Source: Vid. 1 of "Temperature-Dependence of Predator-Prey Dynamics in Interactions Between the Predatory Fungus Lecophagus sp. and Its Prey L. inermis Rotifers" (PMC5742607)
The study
The authors isolated a predatory fungus, Lecophagus sp. (clone Z1), from wastewater treatment plant activated sludge. They keep single conidia (asexual spores) in wells of spring water with Lecane inermis rotifers at 8, 15 or 20 °C, and follow prey capture, mycelium growth and production of new conidia.

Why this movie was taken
It accompanies the description of the fungus and its conidia. It is a single-panel transmitted-light view with no fluorescent marker or stain mentioned. The paper describes branched, septate mycelium about 6.5 µm wide, with adhesive pegs 14–17 µm long that trap rotifers, and lateral conidiogenous cells bearing 2–5 septate conidia, mostly 95–125 µm long. Observations in the study used an inverted Olympus microscope at ×200; the settings and temperature for this movie are not stated. There is no scale bar or clock, and the frame interval and real duration are unknown. Many frames in the file are repeats.

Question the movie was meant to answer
What happens to the conidia borne on the mycelium over the sequence, and how?

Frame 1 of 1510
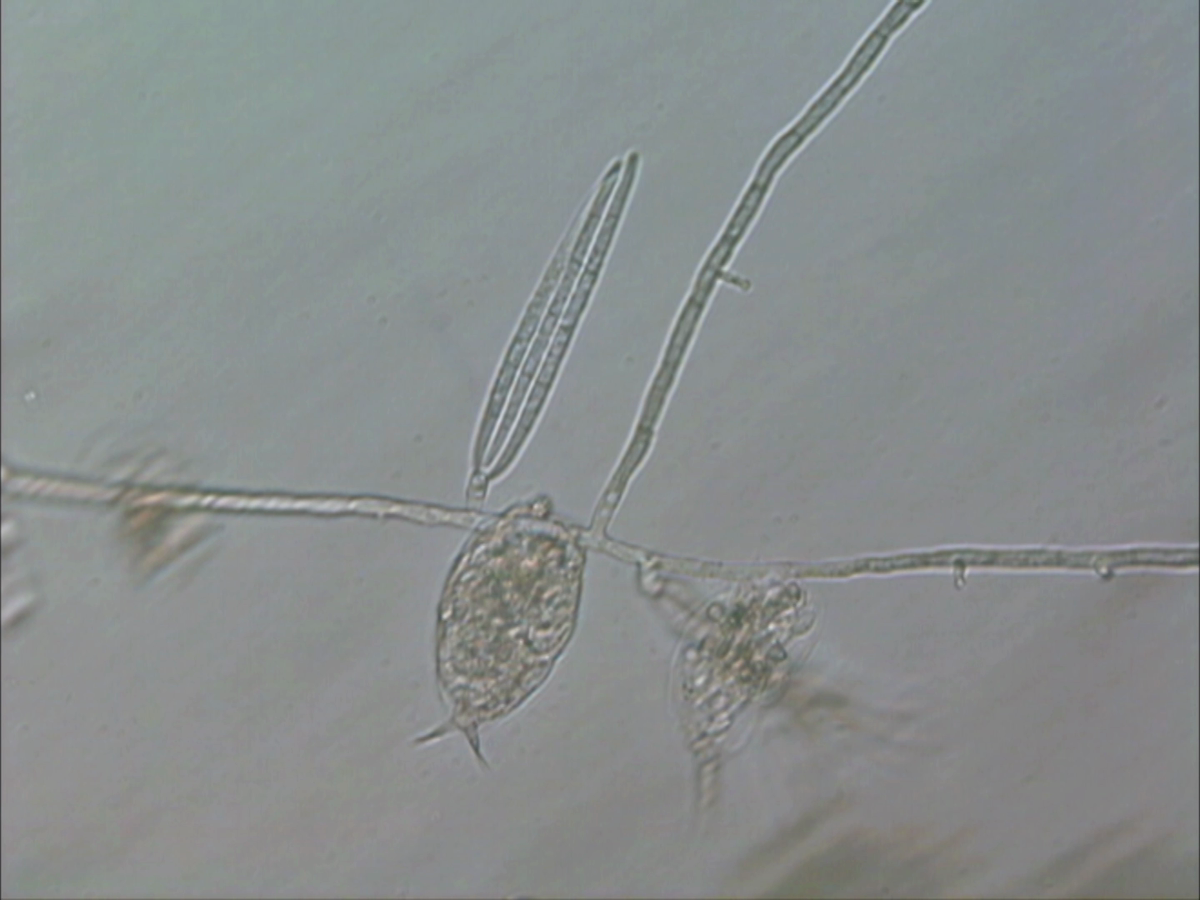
Lecophagus feeds by turning its hyphae into traps: short adhesive pegs catch a grazing rotifer, usually by its mouth or head, and in related fungi the peg then grows into the prey and fills it with assimilative hyphae. Nutrients from the animal support new mycelium and asexual spores, the conidia, which form on lateral conidiogenous cells and spread the fungus to new prey. The movie asks what becomes of the conidia while they are still borne on this mycelium.

Here the fungus has already fed. One rotifer, its two toes pointing away, is held head-first against the hypha, its body packed with coarse granular material where organs should be recognisable. A second is more disorganised, with rounded profiles that could be fungal cells or prey remains. Between the two, a rounded projection on the hypha carries parallel-sided strands that slope out of focus across the second prey, possibly a second spore cluster. Unoccupied pegs project from the branch and the main hypha. Hyphal segments beside the prey look paler than the dense branch, so cytoplasm has probably moved into growing parts, though focus contributes.

Just beside the first rotifer, a short conidiogenous cell bears a tight bundle of slender conidia, apparently three, tapering to their tips. They lie nearly parallel, close together at the base, filled with granular, vacuolate cytoplasm. They look full-sized; a single frame cannot show whether they are ready to separate.

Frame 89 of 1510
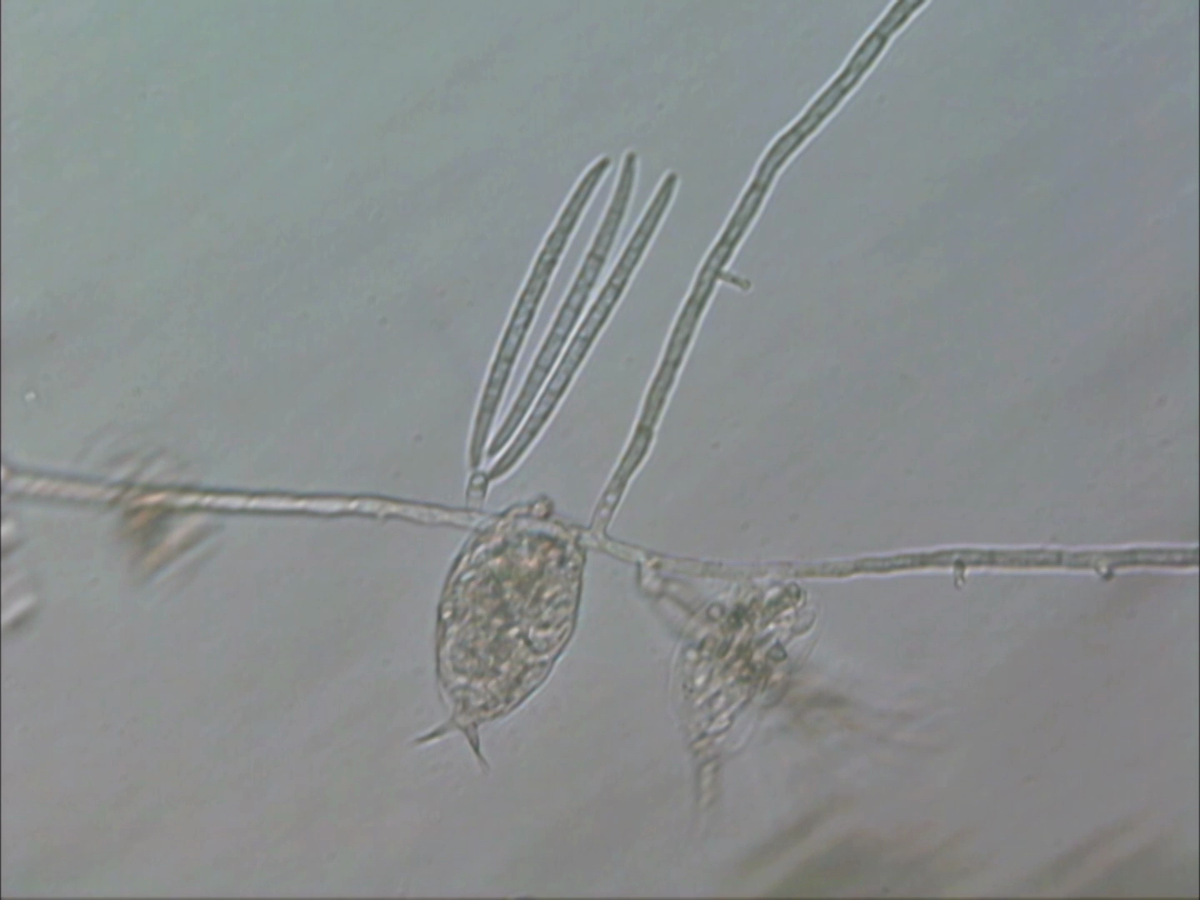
The conidia have come apart at their tips: the bundle opened abruptly into a fan of three, confirming the count. The spore nearest the branch swings outward by about seven degrees, the outermost springs the other way, and the middle one slides tip first by about three percent of its length. That slide leaves the middle spore's base clear of the conidiogenous cell by about one-twentieth of a spore length, with no neck visible between them, so it is probably already released. The other two stay seated, and all three keep their length, so this is not growth. The hypha, pegs and dead prey hold still, which argues against the whole mycelium being pushed.

The spores probably lay bowed against one another, held by a weak surface contact or a film of mucilage, and sprang outward when it gave way. A local water current or a nudge from a passing animal could also have parted them, and without a known frame interval "abrupt" cannot be turned into a speed.

After opening, the outermost spore on the side away from the branch comes into focus and drifts slightly back toward the middle one, showing that the spores can still flex or pivot near their bases. With the spores separate, cross-banding along each is clearer, consistent with septa between vacuolate compartments.

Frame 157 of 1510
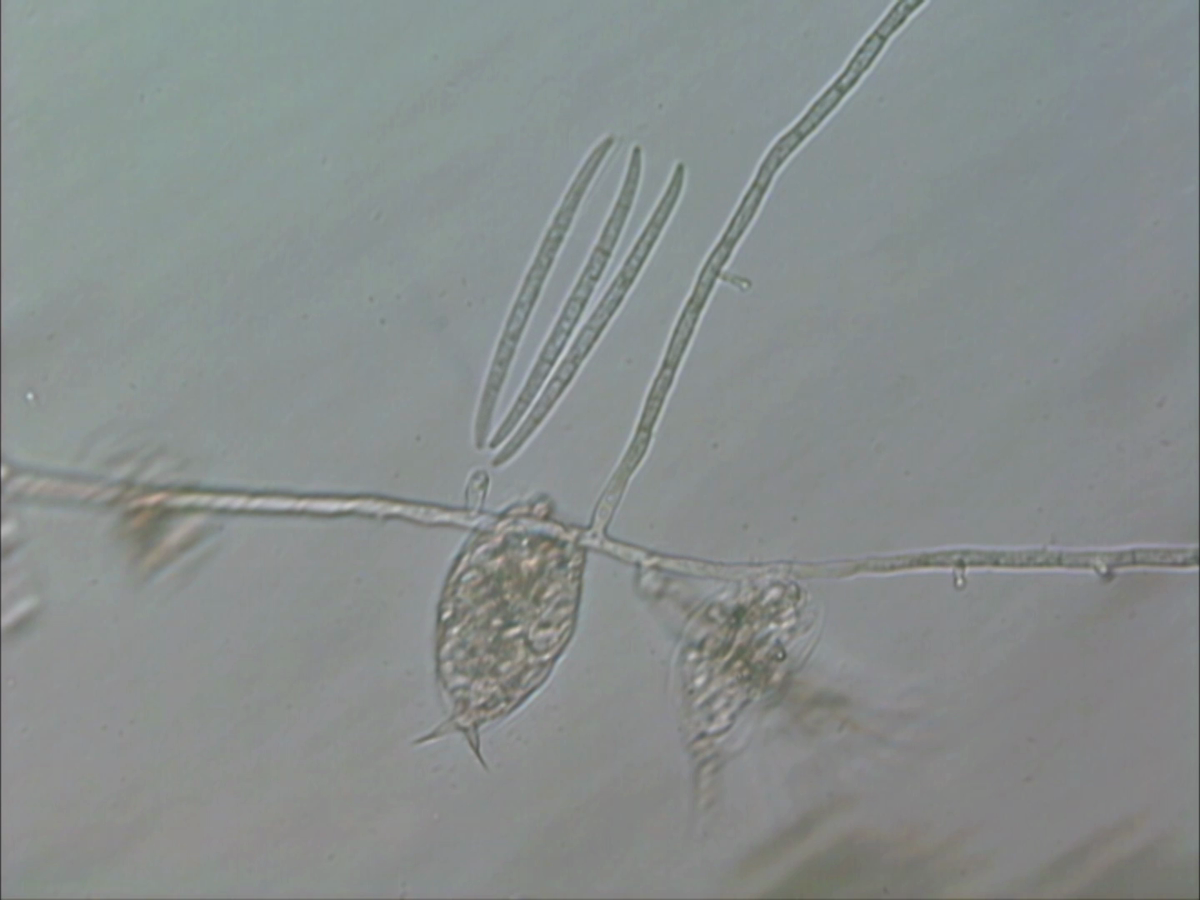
The fungus now releases its remaining conidia, one after the other. The middle spore already stood clear of the conidiogenous cell; the spore nearest the branch now slides off the cell's shoulder, and the outermost is the last to leave, withdrawing from its apex a little later. All three then lie just beyond the cell, bases drawn out from where they sat by roughly one-twentieth of a spore length. The earlier fanning therefore looks like part of release, perhaps levering already weakened joints one at a time.

The spores stay whole and the conidiogenous cell remains standing with a smooth, closed tip. No collapse or leaking cytoplasm is visible, which suits a septum splitting between two sealed walls better than a torn cell. Turgor bulging the paired walls apart could finish such a split, but the septum itself is not resolved.

After parting, the gap widens only slightly and the spores keep their fan, so this is not a forceful shot. A weak current, or residual mucilage between the bases, could keep them together. The outermost spore moves somewhat farther than its neighbours, and its tip fades and doubles in outline as it does so. Mycelium and prey stay put.

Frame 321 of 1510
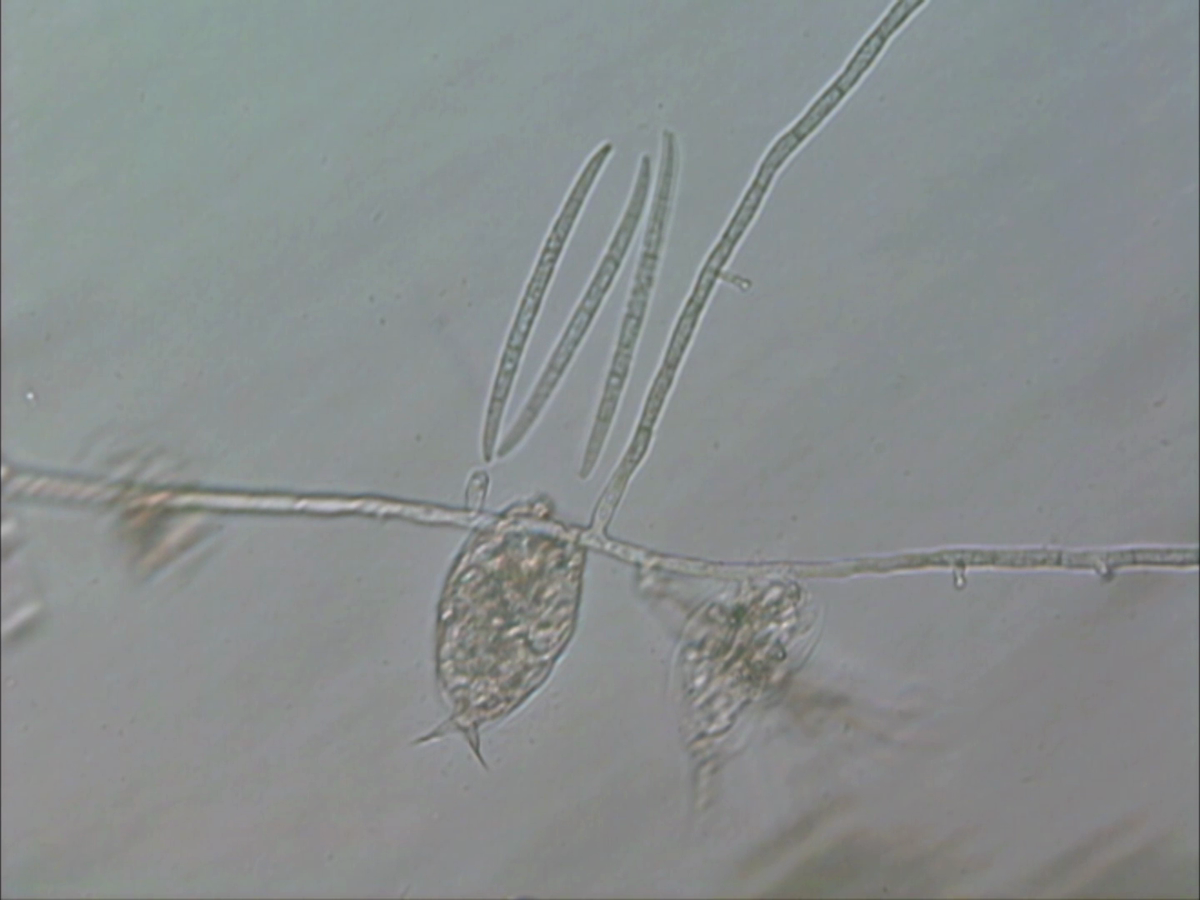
The released conidia now start to separate from one another. The one nearest the branch hypha first slides slowly tip first, then swings abruptly through about 18 degrees: its base moves toward the branch by between a fifth and a quarter of a spore length while its tip moves less and the opposite way, toward the middle spore. The spore therefore pivots about a point in its distal third and then nearly holds position. Its base looks smeared during the swing because successive positions overlap in the image, so this is a turn rather than a dip in depth. The other two stay paired at their bases, so something still holds them there, probably residual mucilage or simple contact. Loss of such a hold on the third spore, perhaps with a slight current, could explain its slow slide and sudden swing.

The pair also settles slightly back toward the conidiogenous cell, so the drift after release is not steadily outward. That favours passive movement over continued propulsion. All three spores stay whole, with no germ tube or peg visible, and the conidiogenous cell stays closed without a replacement spore. Mycelium and prey are unchanged.

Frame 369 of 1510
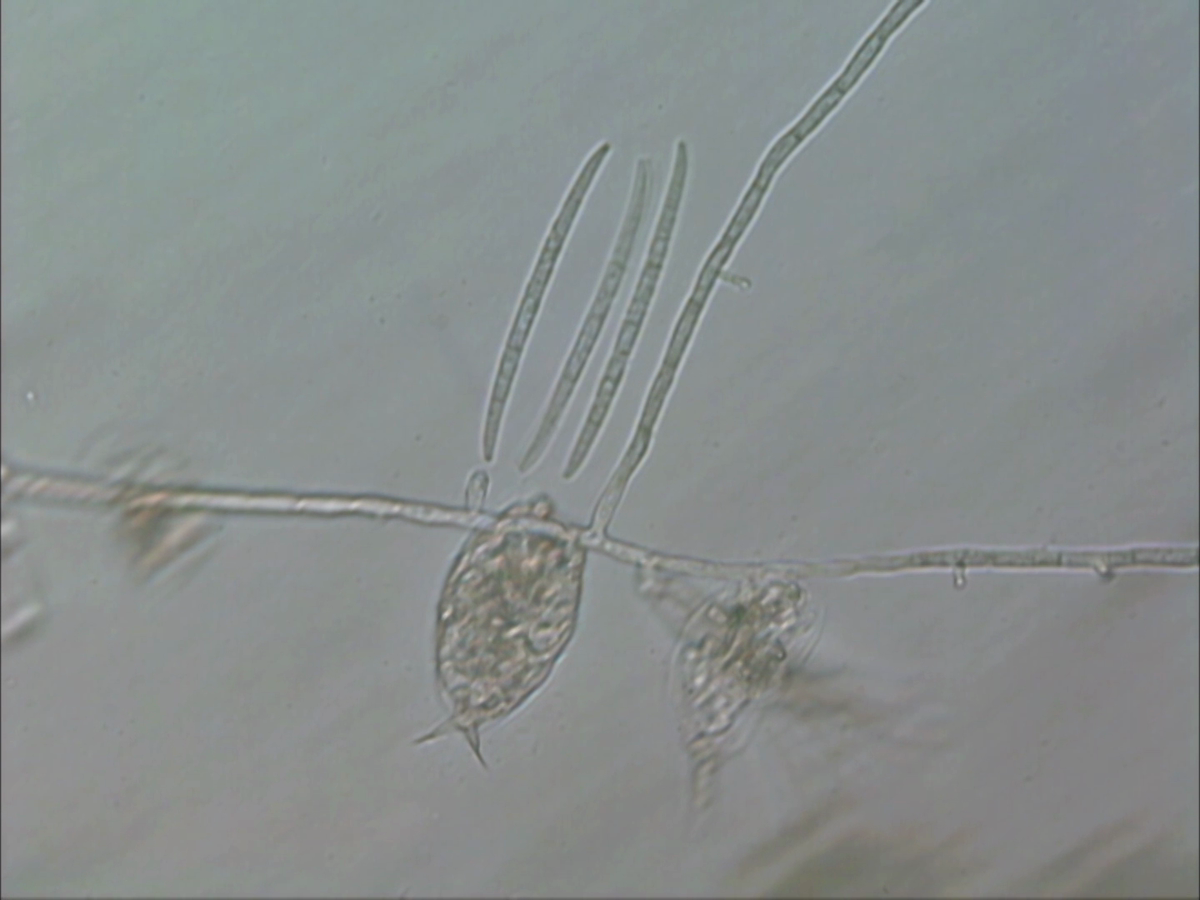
The last basal pairing gives way, so the three conidia now lie as separate, nearly parallel spores. The middle spore's base slides away from its outer neighbour toward the branch, slowly at first and then in a quicker final step, by under a tenth of a spore length. Its tip hardly moves, so it turns by only about four degrees; its doubled outline late on comes from overlapping successive positions. The hold between the bases was therefore weak, as thinning mucilage or simple contact would be.

The spore nearest the branch reverses part of its earlier swing, turning about five degrees: its base moves back toward the middle spore while its tip moves toward the branch. Neighbours turning in opposite senses do not fit one uniform current. Small local eddies, uneven sinking or brushing contact are likelier, since spores this long should show little Brownian rotation.

The outer spore stays beside the closed conidiogenous cell, perhaps lightly tethered or simply resting there. The mycelium and first prey are unchanged, but late in the interval the blurred material beyond the second prey starts to shift.

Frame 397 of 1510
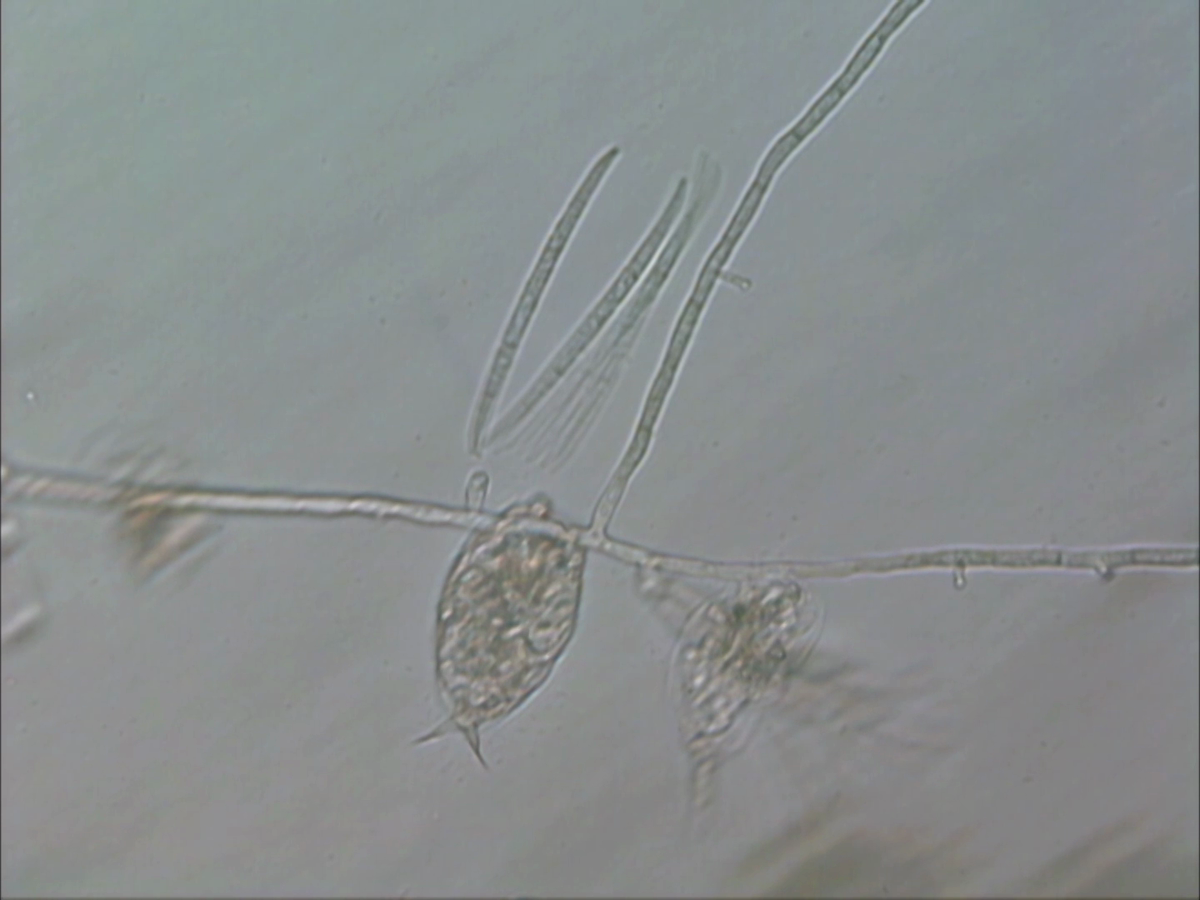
The freed conidia now turn together in one sense, tips toward the branch hypha and bases away from it. The middle spore turns by roughly fifteen degrees, and the outer spore by only about four. The spore nearest the branch follows, with its base caught at several overlapping positions as it sweeps toward the middle spore; the smear there is movement, not a change of shape. A shared turn suggests weak local flow or shear, unequal perhaps because the spores lie at different depths. Its neighbour's tip closes on the spore nearest the branch, though contact is uncertain.

Beyond the second prey, the blurred material at the far ends of the strands that run across it from the hyphal projection also spreads into separate streaks. These could be the tips of a second spore cluster beginning to part, though they are too far out of focus to show septa, and loose debris moving in the same water remains possible.

The middle spore's base swings back almost to the outer spore's base, so the separation I called final was reversible; a lingering tether remains possible. The conidia stay whole, and the hyphae and conidiogenous cell keep still, which favours passive movement.

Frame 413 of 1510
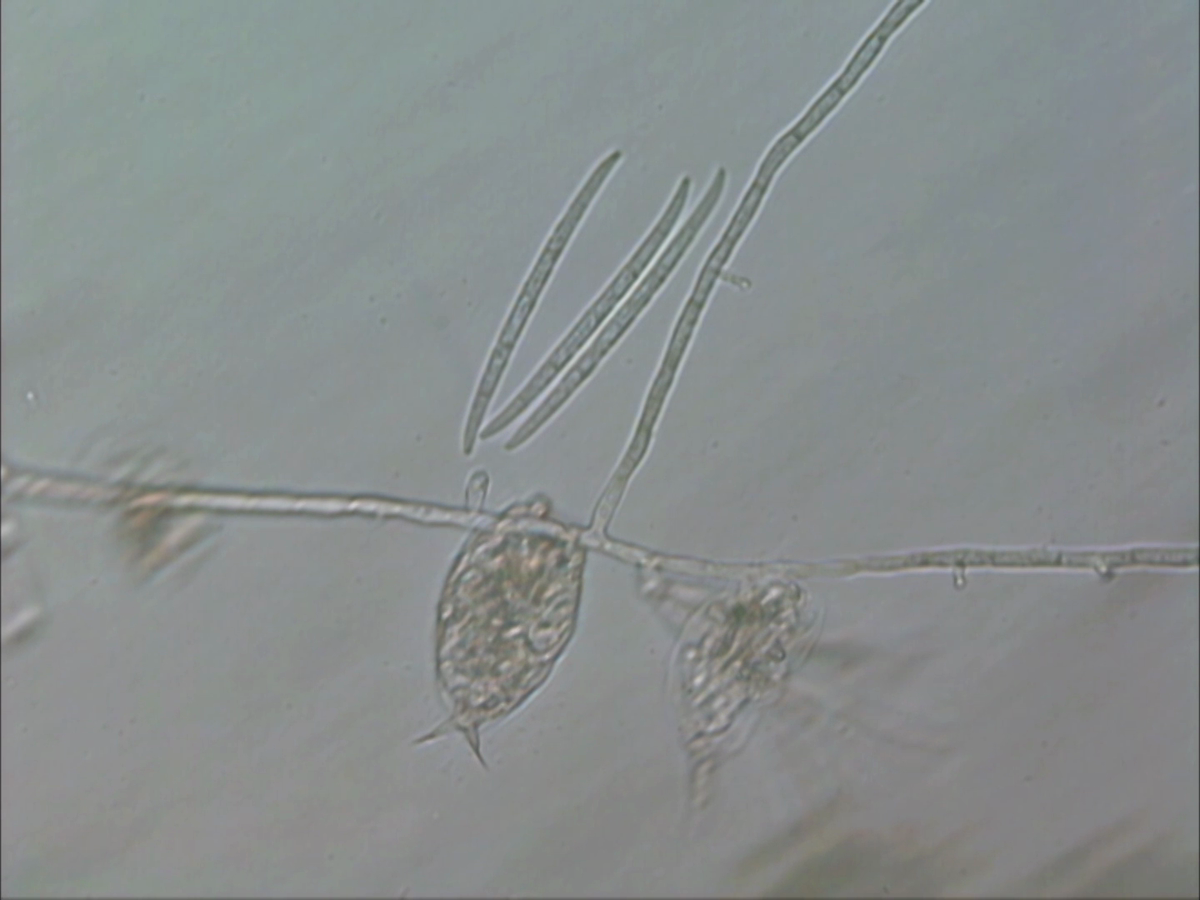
The conidium nearest the branch hypha completes its turn, sweeping its base away from the branch until it lies alongside the middle spore with only a narrow gap between them. It has pivoted by nearly twenty degrees in all, tip toward the branch. Its outline is crisp again once it stops, so the earlier smear at its base was motion and not damage. A common flow that has lined the two up would explain this; a sticky attraction is possible but not shown.

Seen at full length, it matches its neighbours, with a closed, tapered base and regularly spaced vacuoles. The spores are about twenty hyphal widths long; against a hypha about 6.5 µm wide that is very roughly 130 µm, at or above the upper end of the range reported for most mature conidia.

Beside the second prey, strands arising at the hyphal projection also swing, coming to lie more nearly along the main hypha, and the streaks beyond the prey move the same way. They turn about the projection while the hyphae keep still, which suits a second cluster of spores still seated there, out of focus. The first group's outer spore shifts only slightly, and its conidiogenous cell remains closed and bare.

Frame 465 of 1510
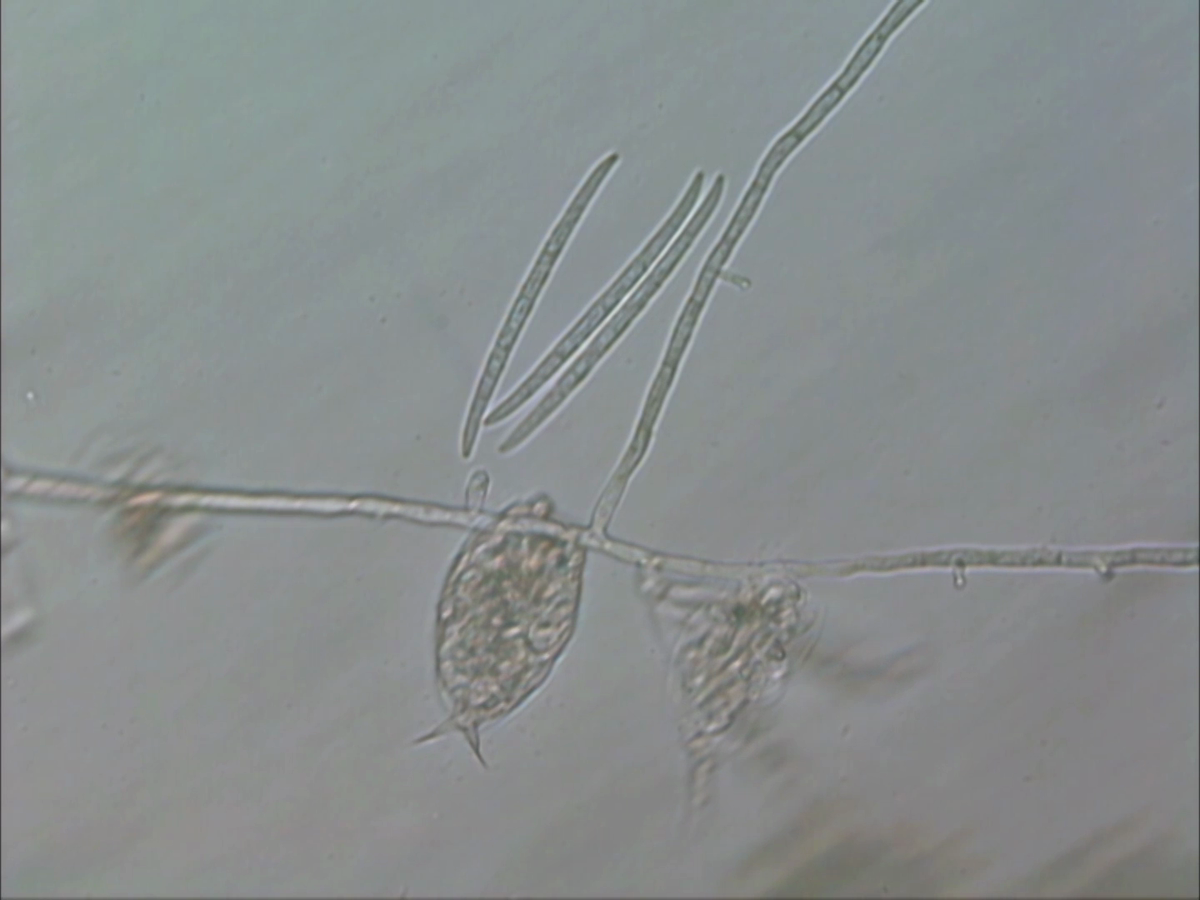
The freed middle conidium now glides lengthwise between its neighbours, showing that it is no longer held firmly to either. It advances gradually, tip first, by about one-twentieth of its length, while the other two slip very slightly the opposite way, toward the bare conidiogenous cell. It also turns a couple of degrees, so its tip closes on that of the spore nearest the branch.

Its base slides away from the outer spore's base yet stays close beside that spore's flank. This weakens the earlier idea of a lingering tether between their basal ends, although a thin mucilage film that lets them slide is not excluded. Slight local flow probably drives the motion.

Across the second prey, the out-of-focus strands now spread widely: one set stays nearly parallel to the main hypha, while a separate dark blur sweeps beneath the prey, away from it. That is how a second bundle would look if its members were fanning apart about the hyphal projection, as the first bundle did.

The first group's spores remain whole and sharply focused, fitting a shared depth but not proving that they rest on the well floor. No germ tubes or pegs appear, so dispersal remains local and passive.

